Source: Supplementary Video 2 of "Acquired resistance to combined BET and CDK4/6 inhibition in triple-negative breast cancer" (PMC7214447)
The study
The authors treat human triple-negative breast cancer cell lines with the BET inhibitor JQ1, the CDK4/6 inhibitor palbociclib, or both, and study how the cells respond, including by live imaging of individual cells.

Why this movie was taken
It is one of a set comparing SUM159 cells in DMSO, JQ1, palbociclib or the combination; this one is JQ1 alone. Cells carry H2B-GFP (green, histone, marks chromatin) and membrane-TdTomato (red, marks the plasma membrane). Single panel, widefield microscope, 20X 0.5 NA objective; 4 z-steps of 0.5 µm were taken, but how they were combined for display is not stated. Images were acquired every 10 min. The printed clock is hours:minutes after drug addition and runs from 34:10 to 40:40; the file has more frames than time points, so images may be repeated or blended. No scale bar; the JQ1 dose for this movie is not clearly stated.

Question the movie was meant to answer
How do the chromatin and the cell body of a JQ1-treated cell behave over this period, and how does any division proceed?

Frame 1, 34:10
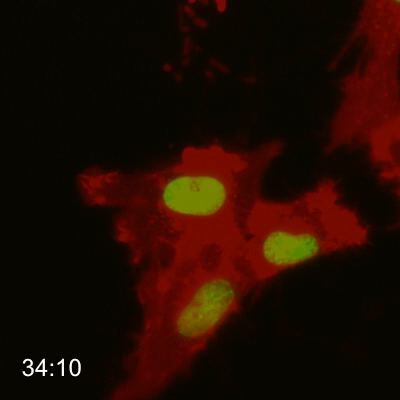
These SUM159 cells are flat, migratory triple-negative breast cancer cells, and about 34 hours into JQ1 all three nuclei in the central group are in interphase. H2B-GFP fills smooth oval or indented nuclei with dispersed chromatin, and no condensed chromosomes are visible. The dark patch in the upper nucleus is probably a nucleolus, where chromatin is sparse. Membrane-TdTomato shows spread cell bodies with broad lamellae and tapering extensions, so the cells are still adherent. Their borders merge where the signal is flat and bright, so I cannot tell whether every nucleus has its own cell.

Normally, BET proteins such as BRD4 bind acetylated histones and help RNA polymerase II transcribe genes, including many that drive growth and the cell cycle. JQ1 occupies their bromodomains and releases them from chromatin. In another triple-negative line, JQ1 arrests cells in G1 and lowers transcripts of mitotic kinases such as PLK1, Aurora A and BUB1B (PMC5386699), and in normal cells BRD4 is needed for chromosome segregation (PMC7353023). A cell that enters mitosis should round up, condense and align its chromosomes, separate them, then cleave and respread.

The movie therefore asks whether a JQ1-treated cell still enters division and completes each step. The upper nucleus is the largest and brightest, but expression and focus also affect brightness, so it cannot be assigned to G2.

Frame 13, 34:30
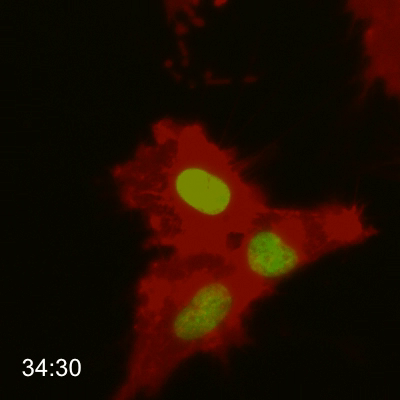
The upper cell pulled in and re-spread within 20 minutes, behaving as a motile interphase cell rather than one clearly rounding for mitosis. By 34:20 its left lamella had collapsed toward the nucleus, leaving straight membrane-TdTomato retraction fibres, thin tethers still stuck to old adhesions. By 34:30 a ragged new lamella had spread over the same side, while fibres now trailed from the opposite flank. Probably actomyosin contraction broke the adhesions, then actin polymerisation pushed the edge back out. JQ1 at this point has not stopped this turnover, though I cannot say whether its rate is altered.

The upper nucleus tilted and became shorter, probably because less spreading flattens it less. Its H2B-GFP looks more uniform and the presumed nucleolar patch has dwindled to a faint slit. Early prophase could do this, but so could a thicker nucleus with near-saturated signal, which would hide fine condensation. The right nucleus became rounder as it moved toward the group's centre, its chromatin still mottled, and the lower nucleus barely changed.

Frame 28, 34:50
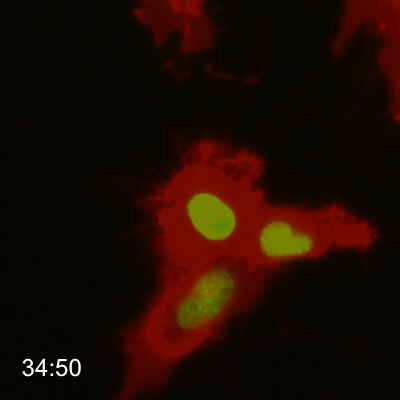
The upper cell is gathering in its spread margins, a stronger contraction than before, but its chromatin still gives no clear sign of mitosis. At 34:40 it still reached outward in a ruffled lamella while the margin below had already pulled in. By 34:50 that lamella had collapsed, leaving faint retraction fibres, and the cell body and nucleus had shifted toward the other two nuclei as a small ruffle formed on the opposite side. This probably reflects actomyosin contraction with a switch in protrusion direction. Early mitotic rounding is possible, but the renewed ruffling and smooth-edged, non-condensed nucleus favour interphase motility. The slit is gone, and the new patch near the nuclear edge mainly lacks overlapping membrane-TdTomato, so it need not be a chromatin gap.

The right nucleus became deeply indented and elongated along its arm, probably squeezed by the narrowing cell. The lower cell also narrowed, but its mottled oval nucleus stayed in interphase.

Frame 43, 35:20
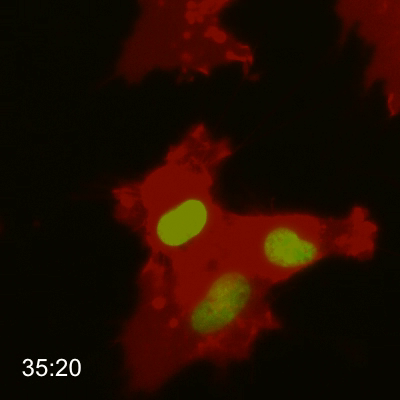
The upper cell is still crawling and changing direction, with no mitotic rounding or visible chromosome condensation. By 35:00 it had spread into a broad lamella, and by 35:10 it pulled away from the right cell toward a leading edge on the far side, trailing retraction fibres. A gap crossed by thin strands opened between their nuclei, suggesting two cells held by remaining adhesions, although a thinning sheet within one cell could look similar. By 35:20 the leading lamella had collapsed, new ruffles had formed on two sides, and membrane had covered the gap again. Contraction and renewed actin-driven protrusion probably alternate here.

The upper nucleus rotated and gained a shallow waist, probably from cytoskeletal forces; its smooth outline favours interphase, though saturation could hide early prophase. The right nucleus became less elongated but stayed indented. The lower cell spread wider and now shows round, membrane-TdTomato-rich bodies, possibly macropinosomes or endosomes, beside an unchanged interphase nucleus.

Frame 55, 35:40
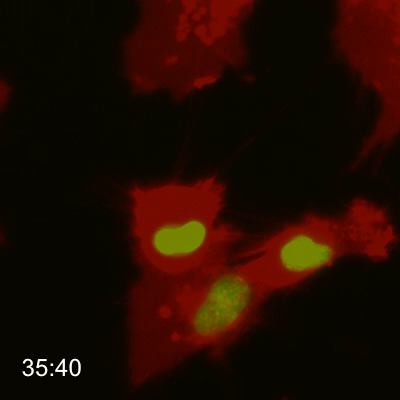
The upper and right cells are pulling apart as each contracts, which strengthens the earlier reading that they are separate cells joined by adhesions. By 35:30 the upper cell had withdrawn most of its ruffles into a compact body, keeping a ragged fringe on one flank, and a gap had opened beside the right cell. By 35:40 the fringe was gone and that gap was wider, crossed by thin membrane-TdTomato strands, and long retraction fibres marked where the upper cell's far edge had been. Actomyosin tension probably drives this. The upper cell's corners are still anchored, so it is less spread but not a mitotic sphere.

The upper nucleus lost about a fifth of its outline area by 35:30 and its waist deepened into a bean shape, probably through cytoskeletal forces as the cell thickened. A bent, smooth nucleus favours interphase, but early condensation could also shrink it and would be hidden by saturation. The right nucleus also lost most of its mottling and brightened as its cell narrowed. Thickening or focus could explain this, though early condensation remains possible. The lower cell lost its ruffles on one side, while its nucleus stayed mottled and in interphase.

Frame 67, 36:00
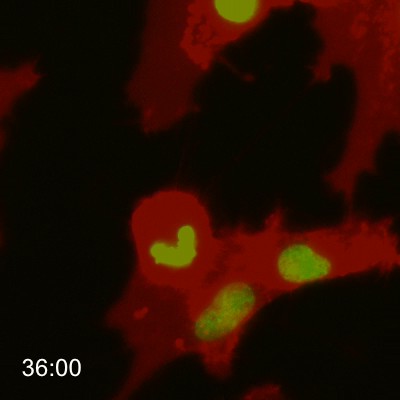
The upper cell has probably entered mitosis, and JQ1 has not prevented this entry. By 35:50 it had lost its anchored corners and rounded into a smooth dome, while its bean-shaped chromatin had become a smaller, deeply notched V, its arms about a third thinner than the bean. By 36:00 the arms were no narrower, but the V's edge was knobbly, as expected of condensed chromosomes in prometaphase. The nuclear envelope probably broke down around 35:40 to 35:50, letting spindle microtubules gather the chromosomes, although neither is labelled. The V could be a bent, forming plate or chromosomes partly wrapped around a spindle; a multipolar spindle is also possible. A folded interphase nucleus is now less likely. The contraction at 35:40, which I read as favouring interphase, was thus probably early mitotic rounding.

The right nucleus regained its mottling as its cell re-spread and covered the gap, which argues against early condensation there. The lower nucleus remains in interphase.

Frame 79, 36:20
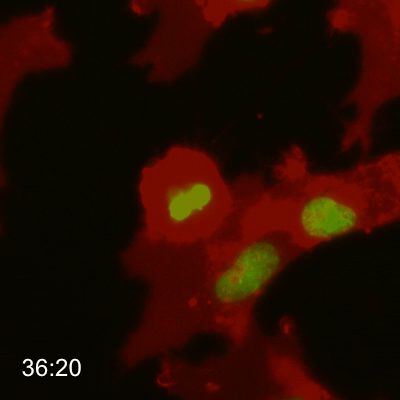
The upper cell is gathering its chromosomes into a metaphase-like arrangement, which makes a folded interphase nucleus very unlikely. By 36:10 the H2B-GFP V had become a curved J in a rounder cell, and by 36:20 it had compacted into a short, thick bar with a shallow waist. Spindle microtubules and kinetochore motors probably drive this congression. A bipolar spindle now seems more likely than a multipolar one, though tilt could hide a third arm. A faint haze on one side and a small bump on the other suggest chromatin out of focus, from a tilted plate or chromosomes not yet aligned. No two separated chromatin sets are visible, so anaphase is not evident. About 30 to 40 minutes after probable mitotic entry, JQ1 has not blocked condensation or gathering.

The right cell pushed out new ruffles while its membrane sheet thinned beside the mitotic cell. Both neighbouring nuclei remain mottled and in interphase; the whole field shifted, so their displacement is not migration.

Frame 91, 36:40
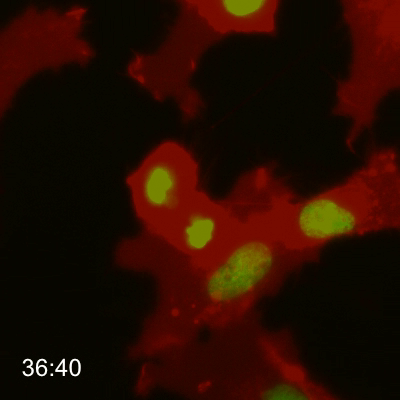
The upper cell has gone through anaphase, so JQ1 has not stopped it from separating its chromosomes. At 36:30 the H2B-GFP mass was one compact disc, probably the metaphase plate seen face-on after the spindle tilted. By 36:40 two condensed sets lay well apart along an axis roughly perpendicular to the 36:20 bar, which supports a bipolar spindle and makes a multipolar one unlikely. Loss of cohesion and spindle-driven separation therefore probably fell within about 10 minutes, some 40 to 50 minutes after probable mitotic entry.

The cell body has lengthened along the same axis, and a notch between the sets on one side probably marks the actomyosin furrow. Cytokinesis is not visibly complete. The sets look unequal, and a haze trails inward from the larger one; tilt or focus could explain both, but a lagging chromosome or uneven segregation remains possible.

The right cell withdrew its ruffle and re-protruded toward the dividing cell. Its nucleus and the lower one remain in interphase.

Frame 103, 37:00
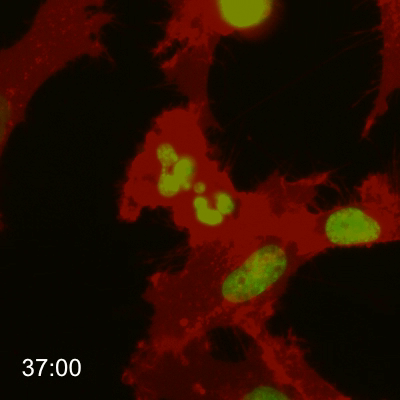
The dividing cell is leaving mitosis with its chromatin broken into lobes, so JQ1 has not blocked mitotic exit, but segregation was probably faulty. By 36:50 the two H2B-GFP sets had moved closer, and one had a ring-like hole, which can be normal in telophase. By 37:00 one set was several lobes linked by small beads, the other a horseshoe, and a small round body lay between them. Nuclear envelopes are probably re-forming around separate chromosome groups. The small body is probably a micronucleus from a lagging chromosome, which gives the haze at 36:40 more weight; sharper focus may also reveal gaps hidden before. A transiently multipolar spindle is again possible.

The cell is re-spreading ragged lamellae as its cortex relaxes. Notches now mark both flanks between the sets, as a furrow would, but the neck stays about as wide as at 36:40 and no membrane boundary crosses it. A normally dividing DMSO-treated cell in the companion movie narrowed its neck by only about a sixth over the same 20 minutes, so this width is weak evidence of failure, and saturated membrane-TdTomato could hide a division plane. Furrow regression, and thus a binucleate cell, remains possible. BRD4 supports chromosome segregation in normal cells (PMC7353023); one cell cannot tie this fault to JQ1.

Both neighbouring nuclei remain in interphase.

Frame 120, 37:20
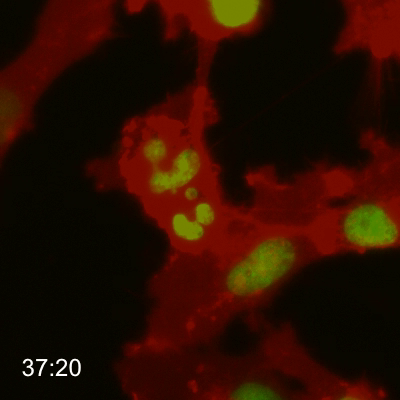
The dividing cell is returning to interphase with its chromatin still in separate lobes, which strengthens the case for faulty segregation. By 37:10 the lobes of the upper set had swollen and become mottled as chromatin decondensed, and one round lobe stayed joined to a curved mass by a thin H2B-GFP strand. The small body between the sets remains separate, as expected of a micronucleus. The lower set is still two or more bright, compact lobes; it may be decondensing more slowly, but thickness or softer focus by 37:20 could also explain the contrast.

At 37:10 the neck persisted, and the lower set lay in a patch with thinner membrane-TdTomato, bordered by the edge of the thick body around the upper set; this could be a flatter second daughter. By 37:20 the neck had widened by about a quarter, and one rounded outline enclosed both sets with no visible boundary between them. Regression into one multinucleated cell could do this. So could daughters pressing together, as in the DMSO movie, where the neck also widened within 40 minutes of separation while two distinct daughters formed. The ragged lamella spread at 37:10, then largely withdrew, leaving rounded bulges, so post-mitotic spreading is not steady. Both neighbouring nuclei remain in interphase.

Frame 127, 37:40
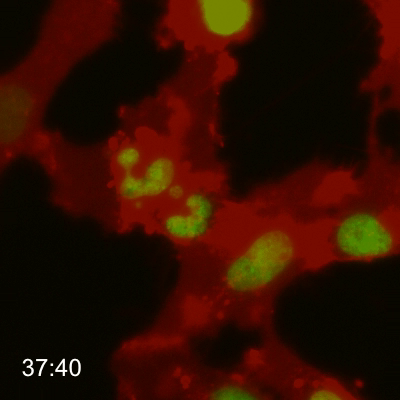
Both chromatin sets are now decondensing into misshapen interphase nuclei. By 37:30 the lower set had lost its compact brightness and become a mottled, continuous horseshoe, catching up with the upper set. The upper set keeps its thin H2B-GFP strand to the round lobe, so these parts probably belong to one lobulated nucleus. The presumed micronucleus persists beside it, dimmer at 37:40, and a faint speck below the upper set may be a second chromatin fragment.

The cell is also re-spreading: a lamella widened on its outer flank until it met the neighbouring cell, and by 37:40 another broad sheet extended toward the cell above. Renewed adhesion and actin-driven protrusion probably drive this.

At 37:30 the thick body around the upper set and presumed micronucleus ended beside the lower nucleus, which lay mainly where membrane-TdTomato was thin, much as at 37:10. By 37:40 thicker membrane covered part of it again. The lower nucleus could therefore be in a separate, flatter daughter. A thin part of one binucleate cell would look similar, and no clear boundary settles it. Both neighbouring nuclei remain in interphase.

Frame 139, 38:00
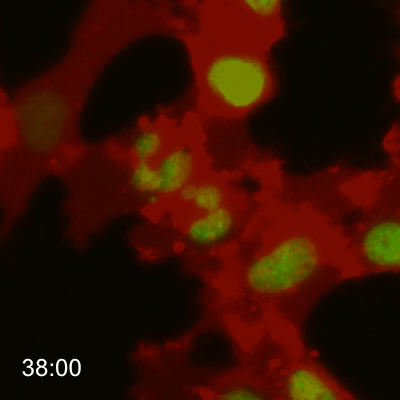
The divided cell's nuclei stay lobed about 80 minutes after anaphase, so the abnormal nuclear shape is outlasting decondensation. The lower horseshoe has narrowed at its bend into a round lobe and an oval lobe that still touch, while the upper nucleus keeps its thin H2B-GFP strand. Nuclear envelopes probably formed around incompletely gathered chromosomes, and shifting cell tension now reshapes the lobes. The presumed micronucleus now abuts the lower round lobe, but its distinct outline gives no sign of fusion; the small speck also persists.

Thick membrane-TdTomato signal again surrounds part of the lower nucleus and the micronucleus, so the thin zone that suggested a separate, flatter daughter did not last. Overlapping daughters and one binucleate cell would both look like this, so cytokinesis stays open.

The cell above crawled quickly toward the group, its thick body replacing much of the thin sheet between them, well beyond the field shift. Its saturated nucleus cannot be staged. The right neighbour remains in interphase.

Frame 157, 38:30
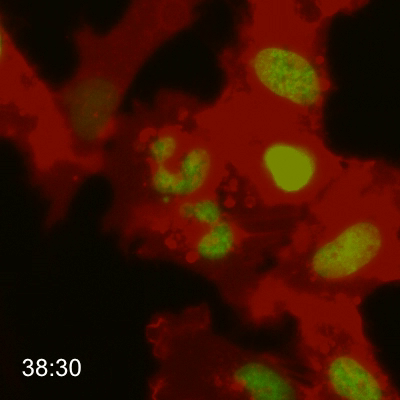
The divided cell is flattening and moving away from the lower neighbour, so its abnormal mitosis has not stopped it from readhering and moving. From 38:10 it extended a lamella over its outer flank, and by 38:30 membrane-TdTomato over much of the body was thinner. Thin strands across the sheet toward the lower neighbour are probably retraction fibres. Round membrane-TdTomato bodies may be macropinosomes, or blebs left from the post-mitotic cortex.

Both chromatin sets travelled together beyond the field shift, the lower one tucking closer to the upper. This fits one binucleate cell or adherent daughters, and the thinner signal shows no clear boundary between them. The upper nucleus keeps its strand and bend. The lower one has narrowed further between two rounder lobes; the presumed micronucleus was distinct at 38:10 but now blends with one, probably by overlap. The speck persists.

The cell above kept crawling inward at a steady pace, spreading a thick body beside the divided cell. Its saturated nucleus narrowed slightly but still cannot be staged. The original right neighbour had left view by 38:30, in interphase when last seen.

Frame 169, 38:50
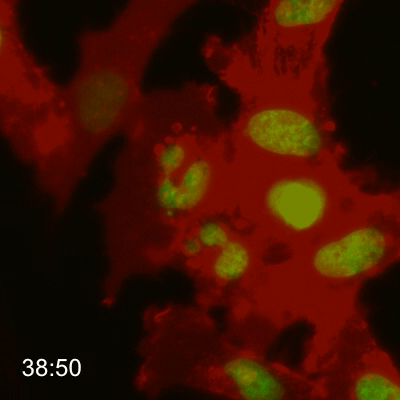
The divided cell is still spreading about two hours after anaphase, with its nuclei still misshapen. A thin membrane-TdTomato sheet widened on its outer side and by 38:50 reached further, ending in a narrow, adherent tip, probably through actin-driven protrusion. The presumed micronucleus was already distinct beside the lower nucleus at 38:40, which supports my reading that its blending at 38:30 was overlap, not fusion. The lower nucleus remains two lobes joined at a narrow waist, and the upper keeps its strand and bend. The speck persists.

By 38:50 the two chromatin sets had drifted apart by about a fifth of their spacing, reversing their earlier approach. Separate daughters or nuclei shifting within one binucleate cell could do this, so cytokinesis stays unresolved.

The saturated cell and the one behind it crawled inward, with another nucleus following. Thick membrane now fills most of the thin, stranded sheet beside the lower neighbour, probably as these cells spread over or into it. The mottled nuclei around the divided cell remain in interphase.

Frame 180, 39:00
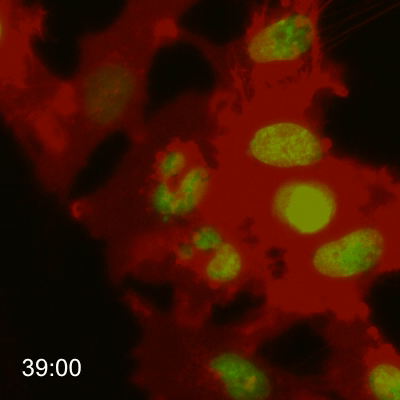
The divided cell is still spreading, now reaching sideways and joining up with the cell on its outer side. Its thin membrane-TdTomato sheet widened to a new ruffled tip beside that neighbour, while the narrow tip seen at 38:50 disappeared. Probably one protrusion lost its adhesion as actin polymerisation drove another. Both chromatin sets barely moved, so the edge is reshaping faster than the nuclei are carried along. The upper nucleus keeps its bend and its round lobe, still joined by the narrow H2B-GFP strand. The lower nucleus stays two-lobed with a distinct presumed micronucleus, and the speck persists. No boundary resolves cytokinesis.

The cell following the group from above crawled inward, leaving long, straight retraction fibres behind its nucleus. The lower neighbour's extension pulled back, opening a larger gap, while its nucleus stayed in place and in interphase. The saturated nucleus looks rounder, with a dimmer shoulder, but its cell shows no clear mitotic rounding, so it still cannot be staged.

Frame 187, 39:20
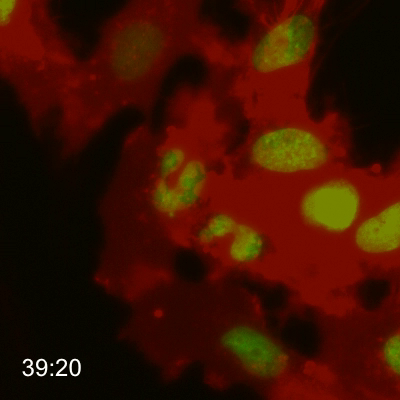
The divided cell has broken away from its outer neighbour, so the joining at 39:00 was only transient contact. By 39:10 a cleft had opened along that border, and by 39:20 the freed membrane-TdTomato sheet had spread into a broad lamella with a second, thicker lobe above the upper nucleus. Probably the neighbour's withdrawal put tension on the contact, while actin-driven protrusion continued elsewhere. The cell below crawled in and its thin sheet narrowed the gaps to small holes.

The lower chromatin set lurched toward the saturated cell and then recoiled. By 39:10 it had moved while the upper barely did, widening their spacing by about a quarter; by 39:20 the spacing had returned to its 39:00 value, with the axis between them turned. A transient pull through the inner adhesions could do this. One binucleate cell and two daughters both remain possible. The lower nucleus keeps its two joined lobes, and the presumed micronucleus now abuts one; overlap could explain this as well as contact. The upper nucleus keeps its bend, round lobe and nearby speck.

The saturated cell and its neighbour moved away from the divided cell, without mitotic rounding.

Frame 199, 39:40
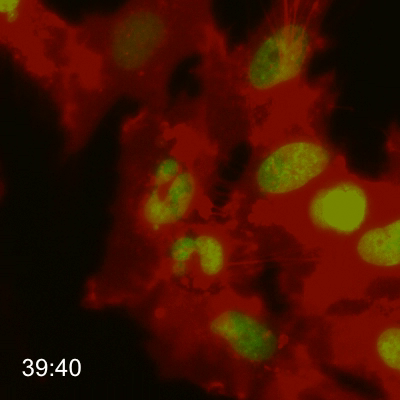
The divided cell is tearing away from the neighbours on its inner side, and its lower chromatin set recoils with the released body. Both sets had moved little by 39:30. By 39:40 the thick membrane-TdTomato bridge had opened into gaps crossed by short strands, one long fibre ran from beside the lower nucleus toward the saturated cell, and this nucleus had shifted rapidly outward. Probably actomyosin tension broke adhesions; the neighbours' opposite drift may have added pull.

The lower set moved further than the upper and ended slightly closer to it. A ragged, membrane-poor cleft now runs inward between them, making separate daughters somewhat more plausible. It does not clearly cross the whole body, so a binucleate cell remains possible.

The lower nucleus bends into an arch but keeps its two joined lobes. The presumed micronucleus was clearly separate at 39:30 before abutting a lobe again, which argues against fusion. The upper nucleus keeps its bend, round lobe and speck. The saturated cell still shows no mitotic rounding.

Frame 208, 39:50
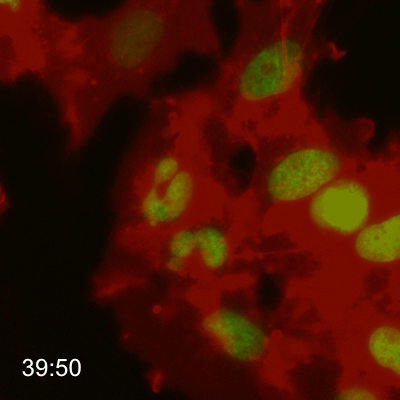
The divided cell is already re-spreading over its torn inner border, so the break at 39:40 did not become a lasting separation. Thick membrane-TdTomato now covers most of the stranded lower gap and runs toward the inner neighbours, leaving one rounded hole; renewed actin-driven protrusion probably closed it, though neighbours may have spread in too. Its outer ruffled corner withdrew, as if protrusion switched sides.

The ragged cleft between the chromatin sets has mostly filled, leaving only a thin membrane-poor rim above the lower nucleus. This weakens the case I drew from it for separate daughters; cytokinesis remains unresolved. The lower nucleus shifted slightly back inward, still an arch of two joined lobes with the presumed micronucleus beside it. The upper nucleus keeps its bend, round lobe and speck.

The neighbouring mottled nucleus moved up against the saturated one, which barely changed and shows no mitotic rounding. Behind it, another cell crawled inward trailing retraction fibres, its interphase nucleus showing a probable nucleolus.

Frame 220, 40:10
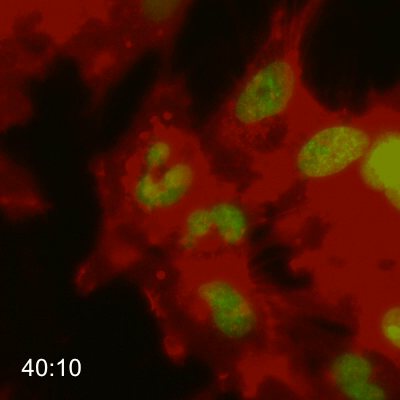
The divided cell is pulling in its thick body and losing its link to the cell above, about three and a half hours after anaphase. By 40:00 its membrane-TdTomato-rich bridge had collapsed into a scalloped body around the upper nucleus, leaving a thin sheet and round bodies, perhaps blebs or macropinosomes. By 40:10 an open gap lay where the bridge had been. Contraction probably drove this; meanwhile the cell above crawled inward, its retraction fibres drawn into a tapering tail.

Allowing for the field shift, the upper chromatin set moved outward with its contracting body while the lower roughly held its place, so their spacing grew by about a tenth. Thick membrane lies between them without a visible division plane, although a serrated membrane-poor line below the lower set probably marks the border with the next cell. With saturated signal, the missing plane cannot favour one binucleate cell over overlapping daughters.

Both nuclei stay lobed and the presumed micronucleus persists; the speck is hard to see. A bilobed nucleus, or two overlapping, enters nearby, its history unseen. The saturated nucleus is leaving view, unstaged.

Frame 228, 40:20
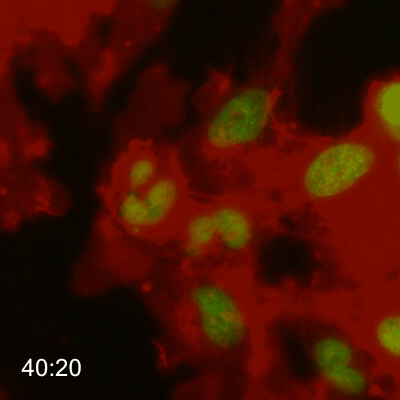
The divided cell is spreading again from its compact body, so the contraction at 40:10 was another short cycle. A faint, thin membrane-TdTomato fan now reaches toward the cell above, and the ruffled outer corner has flattened into a smooth, wedge-shaped lamella, probably as actin polymerisation resumed. Thick membrane also fills the inner gap beside the lower nucleus, leaving one rounded hole below it.

The upper chromatin set moved outward with its scalloped body while the lower barely moved, so their spacing grew. Separate daughters could do this, but thick membrane still joins them without a visible division plane, leaving cytokinesis unresolved. Both nuclei remain lobed, the presumed micronucleus persists, and the speck is visible again beneath the upper nucleus, so it had probably only been obscured.

The cell above crawled inward fast as its tail thinned, leaving branched retraction strands; its nucleolus-bearing nucleus stays in interphase. The bilobed nucleus is now in full view, but one folded nucleus and two overlapping ones still look alike.

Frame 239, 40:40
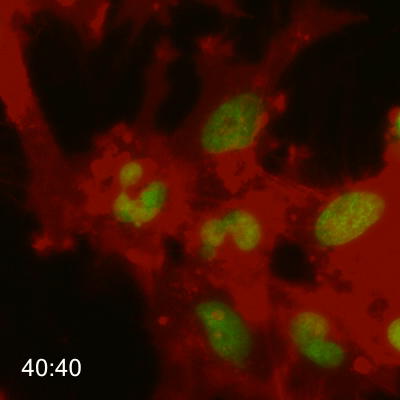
The divided cell is re-spreading on its outer side while its two chromatin sets drift apart. Its wedge-shaped lamella ruffled at the tip by 40:30. By 40:40 a thin membrane-TdTomato sheet bridged the gap to the outer neighbour, built by either or both cells. The thick body shifted off one arm of the upper nucleus, leaving clearer H2B-GFP there. Its rounded edge lobes may be blebs or ruffles.

The sets' spacing grew steadily, by about a quarter, and a thinner, membrane-poor strip now lies between them. This makes separate daughters somewhat likelier than before, but membrane still bridges the strip, so cytokinesis remains unresolved.

The cell above stopped advancing and spread a thin sheet behind its nucleus. Its border with the mottled inner neighbour tore open as that cell moved away.

Four hours after anaphase, both nuclei remain lobed, with the upper strand, presumed micronucleus and speck still visible. Under JQ1 this cell entered and exited mitosis, but probably with faulty segregation. A DMSO-treated cell in the companion movie instead formed two smooth oval nuclei and no micronucleus; one cell on each side cannot assign the fault to the drug.

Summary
BET proteins read acetylated histones to support transcription, and JQ1 displaces them. These SUM159 cells remained adherent and motile 34–41 hours into JQ1, and one completed nuclear division. That cell cycled between protrusion and contraction, rounded by 35:50 with its chromatin already in a V, and by 36:00 that V had the knobbly edge of condensed chromosomes. Probably through spindle forces, the chromosomes gathered into a metaphase-like bar by 36:20 and a disc at 36:30, then separated by 36:40. By 37:00 both chromatin sets were lobed, with a small H2B-GFP body between them. By 37:30–37:40 they had decondensed into misshapen interphase nuclei, probably because envelopes re-formed around incompletely gathered chromosomes. The cell re-spread unsteadily while its nuclei stayed lobed to 40:40. The small body, probably a micronucleus, persisted too, at times abutting or overlapping the lower nucleus. Membrane-TdTomato showed a furrow-like neck from 36:40 to 37:10, which had broadened by 37:20. Neighbouring nuclei that could be staged remained in interphase.

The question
The movie answers partly. One JQ1-treated cell rounded and condensed its chromatin (35:50–36:00), gathered it (36:20–36:30), separated it (36:40) and returned to interphase (37:40), so JQ1 did not block these steps here. Segregation or nuclear reassembly was probably faulty: lobes and a presumed micronucleus appear at 37:00 and remain at 40:40. The DMSO-treated cell in Movie 1 took about 30 minutes from rounding to separated sets, against about 50 here, and made two smooth oval nuclei within 20 minutes more. The authors' caption calls this movie missegregation forming multinucleated cells. Whether cytokinesis finished is unanswered: no division plane resolves, and the sets' drifting apart by 40:40 fits either two daughters or one binucleate cell. Saturated signal and 10-minute sampling limit the detail. One cell per condition, with the DMSO cell filmed only 3–9 hours after treatment, cannot show that JQ1 caused the defect.

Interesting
Both chromatin sets formed lobed nuclei (37:00–40:40), so the fault may arise before or during their separation, through a transiently multipolar spindle (the 36:00 V allows this), or through poor chromosome clustering at exit. From 38:30 the upper set also carried about 1.2 times the H2B-GFP of the lower set plus presumed micronucleus; the DMSO daughters differed by 1.03–1.12 at matching times, so uneven segregation is plausible but not proven. JQ1 lowers PLK1, Aurora A and BUB1B transcripts in another triple-negative line, where spindles nonetheless looked typical (PMC5386699). I am confident of the shape, not the cause. Tubulin, centrosome and lamin reporters, imaged every minute in DMSO and JQ1, would distinguish these.

The two sets moved closer between 36:40 and 36:50, and the neck broadened by 37:20. Alone, this does not show furrow regression: the DMSO daughters also came closer and their neck broadened within 40 minutes, yet they stayed distinct. Another JQ1 cell (Movie 4), which its caption describes as failing cytokinesis, respread as one cell with lobed chromatin, so both outcomes are possible. Anillin and midbody markers with confocal sections would test this, as would following the cell into its next division.

The presumed micronucleus persisted for over three and a half hours without clear fusion and holds about 3% of the total H2B-GFP in the two sets, more than the roughly 1% expected of one average human chromatid. It could hold a lagging chromosome; in other work such envelopes are fragile and often rupture (PMC8080619). I am fairly sure it is distinct chromatin, unsure of its content. Centromere probes would show whether it holds a whole chromosome or fragments; a nuclear-import reporter and cGAS would reveal rupture.

